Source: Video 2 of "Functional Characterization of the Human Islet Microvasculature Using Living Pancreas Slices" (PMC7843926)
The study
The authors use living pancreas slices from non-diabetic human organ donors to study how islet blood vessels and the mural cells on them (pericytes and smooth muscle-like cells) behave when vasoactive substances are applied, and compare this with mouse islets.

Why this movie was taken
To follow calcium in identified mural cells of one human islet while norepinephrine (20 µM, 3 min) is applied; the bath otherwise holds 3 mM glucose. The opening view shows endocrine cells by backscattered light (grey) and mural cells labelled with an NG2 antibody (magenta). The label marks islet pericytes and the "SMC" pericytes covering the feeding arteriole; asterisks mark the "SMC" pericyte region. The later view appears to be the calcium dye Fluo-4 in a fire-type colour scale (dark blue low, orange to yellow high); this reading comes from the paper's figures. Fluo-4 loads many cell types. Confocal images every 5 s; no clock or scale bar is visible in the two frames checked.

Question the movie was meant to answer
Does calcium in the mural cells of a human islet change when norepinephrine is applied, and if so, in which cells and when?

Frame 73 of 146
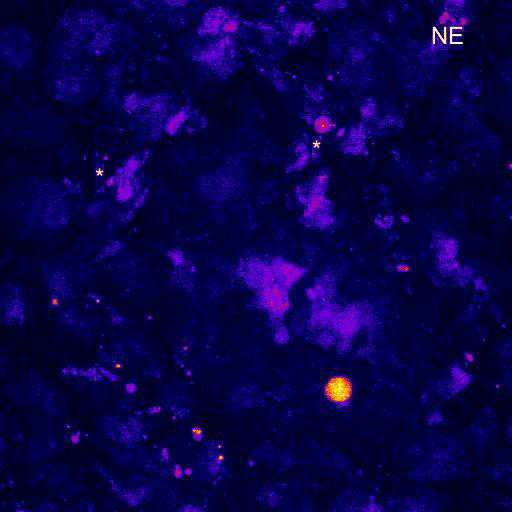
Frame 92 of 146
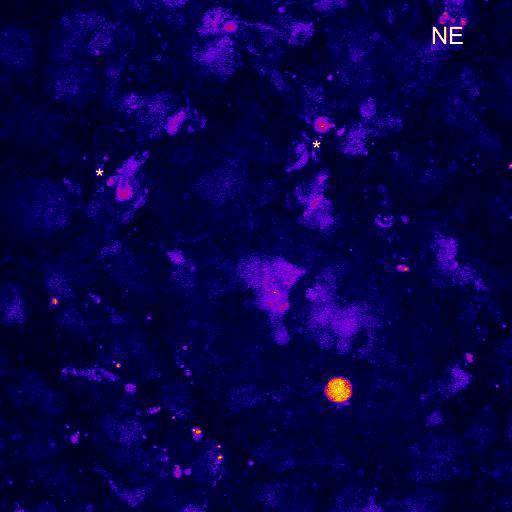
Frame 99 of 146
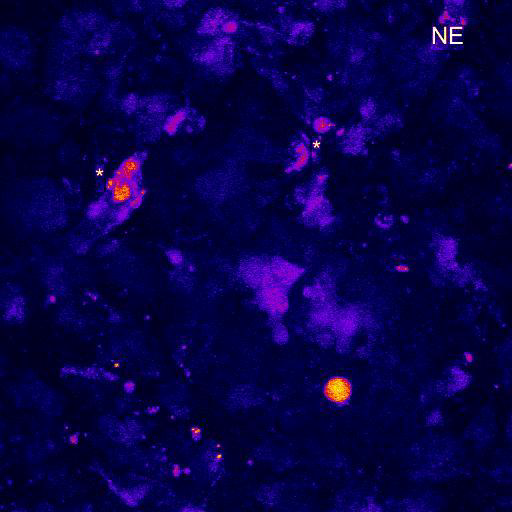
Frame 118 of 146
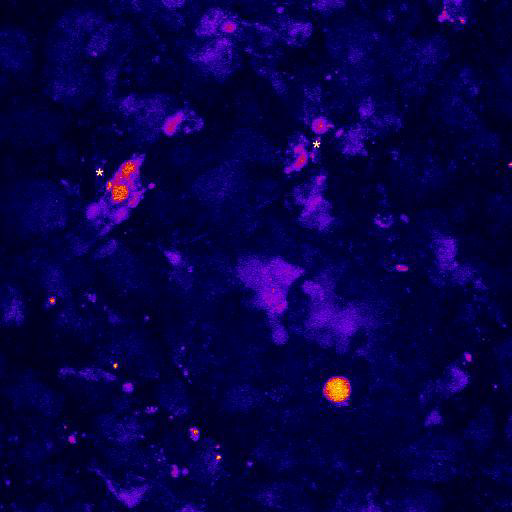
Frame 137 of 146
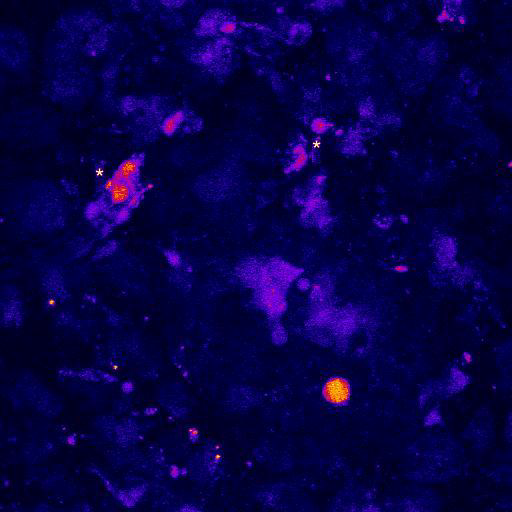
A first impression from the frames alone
Separate arteriolar segments switch on almost together after a long silence, then hold a calcium plateau. Seen: these profiles stay near baseline for most of the norepinephrine label (on from frame 65). The first group then jumps between frames 92 and 99, and the curved profile near the second asterisk follows within a few frames. Both stay bright after the label goes off, with no clear oscillation. Known: α1 receptors on contractile cells usually raise calcium quickly once agonist binds. Inference: slow drug delivery is the simplest cause of the delay. A steep, switch-like onset at separated sites could instead mean a threshold, such as slow depolarisation shared through mural or endothelial gap junctions that then opens voltage-gated calcium channels. The label also lasts 51 frames, longer than the stated 3 min at 5 s per frame, so the delay is approximate.

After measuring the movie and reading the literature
Islet vessel cells respond late to norepinephrine
In one human islet, calcium in contractile cells of the feeding arteriole rises steeply about two and a half minutes after the norepinephrine label appears, cells at the islet edge follow roughly 10 to 30 seconds later, and calcium is still raised when the movie ends, a pattern the source paper already plots and describes.

The tests that would name the cause, an inert dye to time drug arrival and blockers of gap junctions, calcium channels or alpha1 receptors, cannot be run on this movie. What follows is a confirmed observation in one islet with an inferred explanation.

Norepinephrine should make contractile cells on an islet's feeding arteriole raise calcium and constrict. Here they stay quiet for most of the drug label (frames 65-115). All five measured arteriole regions then reach half-rise at frames 93.8-95.7, about 2.5 min after label onset, and rise by 88-158%, while unlabelled neighbours change by no more than 6%. The curved cell at the islet edge follows at frame 97.2 and a weaker edge cell at about 100. These seven keep 53-86% of the plateau at the end; a faint far strand rose only 10% and fell back to about a third. Tissue moves one to two pixels around the same time, and correcting for this leaves the onsets unchanged. None of 111 NG2-bright patches in the islet interior responded.

One part of the description is wrong: the second asterisk marks a pericyte at the islet border, not another arteriolar segment.

Delivery lag followed by a steep response in each cell is the likeliest cause (about 75%). The figures carry similar lags, about 2.1 min in another islet and about 1.6 min to constriction. The movie label and Figure 5E disagree by roughly half a minute, so nominal times are loose. Against this, no flow rate or tracer is given and no other cell type reports arrival.

Coupling between cells is not excluded. On a first pass I found no order along the arteriole, but after registration a weak upstream-first order appears (46 patches, rho 0.37, p=0.01), and neighbouring patches differ by a median of only 2.7 s. Patches are not independent cells, and onset also varies with amplitude. The 10 s lag to the edge cell is too slow for the fast waves seen in rat mesenteric artery, about 2.6 mm/s, but would suit a slow wave, a shared slow depolarisation or a drug front crossing the field.

The paper already has the finding. Its text reports a uniform rise with 'the synchronicity that is needed for vasomotion' and says parenchymal pericytes did not respond; Figure 5E plots the delay, the step, the smaller edge responses and the persistence. What is left is the arteriole-before-edge order, from one islet and three sites, with no way here to separate biology from drug arrival.

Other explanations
1. Coupling between mural or endothelial cells (about 13%). For: steep onsets; neighbouring arteriole patches differ by a median of only 0.54 frames (2.7 s), with 4 of 116 pairs over 2 frames; after registration there is a weak order along the arteriole (46 patches, rho 0.37, p=0.01). This reverses my earlier unregistered result (50 patches, rho 0.10, p=0.47). Patches overlap in cells, so p values are too small. Against: the curved edge cell lags by about 2 frames (10 s), far slower than the 2.6 mm/s waves of rat mesenteric artery (PMC6169741). That speaks only against one fast conducted event; a slow intercellular wave or slow shared depolarisation is not excluded.
2. Slow intrinsic signalling despite prompt arrival (about 8%). Not excluded by any pixel here; 2.5 min is long for receptor signalling (established knowledge).
3. Amplification within each cell, as with TMEM16A and calcium channels in brain pericytes (PMC9057602). Compatible with the best guess, and untested; not scored separately.
4. Motion or focus artefact (less than 3%). Registered rises persist and neighbours stay flat. Slow focus change cannot be measured in one plane. Drift begins with the response, so constriction itself may be moving tissue.

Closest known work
Nearest: PMC7843926 (source, opened). Same islet, same delayed near-synchronous step and plateau, same border-pericyte response. Left over: only the measured order, arteriole before edge, from one islet.
PMC6169741 (opened in passages): gap-junction-dependent calcium waves in rat mesenteric artery at about 2.6 mm/s. Shares coordinated wall calcium; differs in needing potassium-channel block with a calcium-channel activator, and in speed.
PMC9057602 (opened in passages): endothelin-evoked pericyte calcium amplified by TMEM16A and calcium channels. Possible cause of steepness; different organ, species and agonist.
PMC8294852 (opened in passages): synchronous calcium in brain smooth muscle and ensheathing pericytes, asynchronous in capillary pericytes. Different organ and species.
PMC5166522 (opened in passages): norepinephrine constricts kidney vasa recta at pericytes. Diameter, not calcium.

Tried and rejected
Motion artefact: rejected by registration.
My own claim of no order along the arteriole: withdrawn. After registration a weak order appears (rho 0.37, p=0.01). My claim of up to 20 s scatter between neighbours is also withdrawn: the median difference is 2.7 s.
Later onset in higher-amplitude patches: weak (rho 0.39, p=0.008), so part of the order may be an amplitude or dye-level effect.
Pre-jump ramp as slow depolarisation: creep in two regions, already there before the label.
Arrival marker in non-mural cells: none found. An acinar bump of 1-2% coincides with motion and shrinks on registration.
Endothelin movie as timing control: correlation also falls in control vessels, so no clean onset.

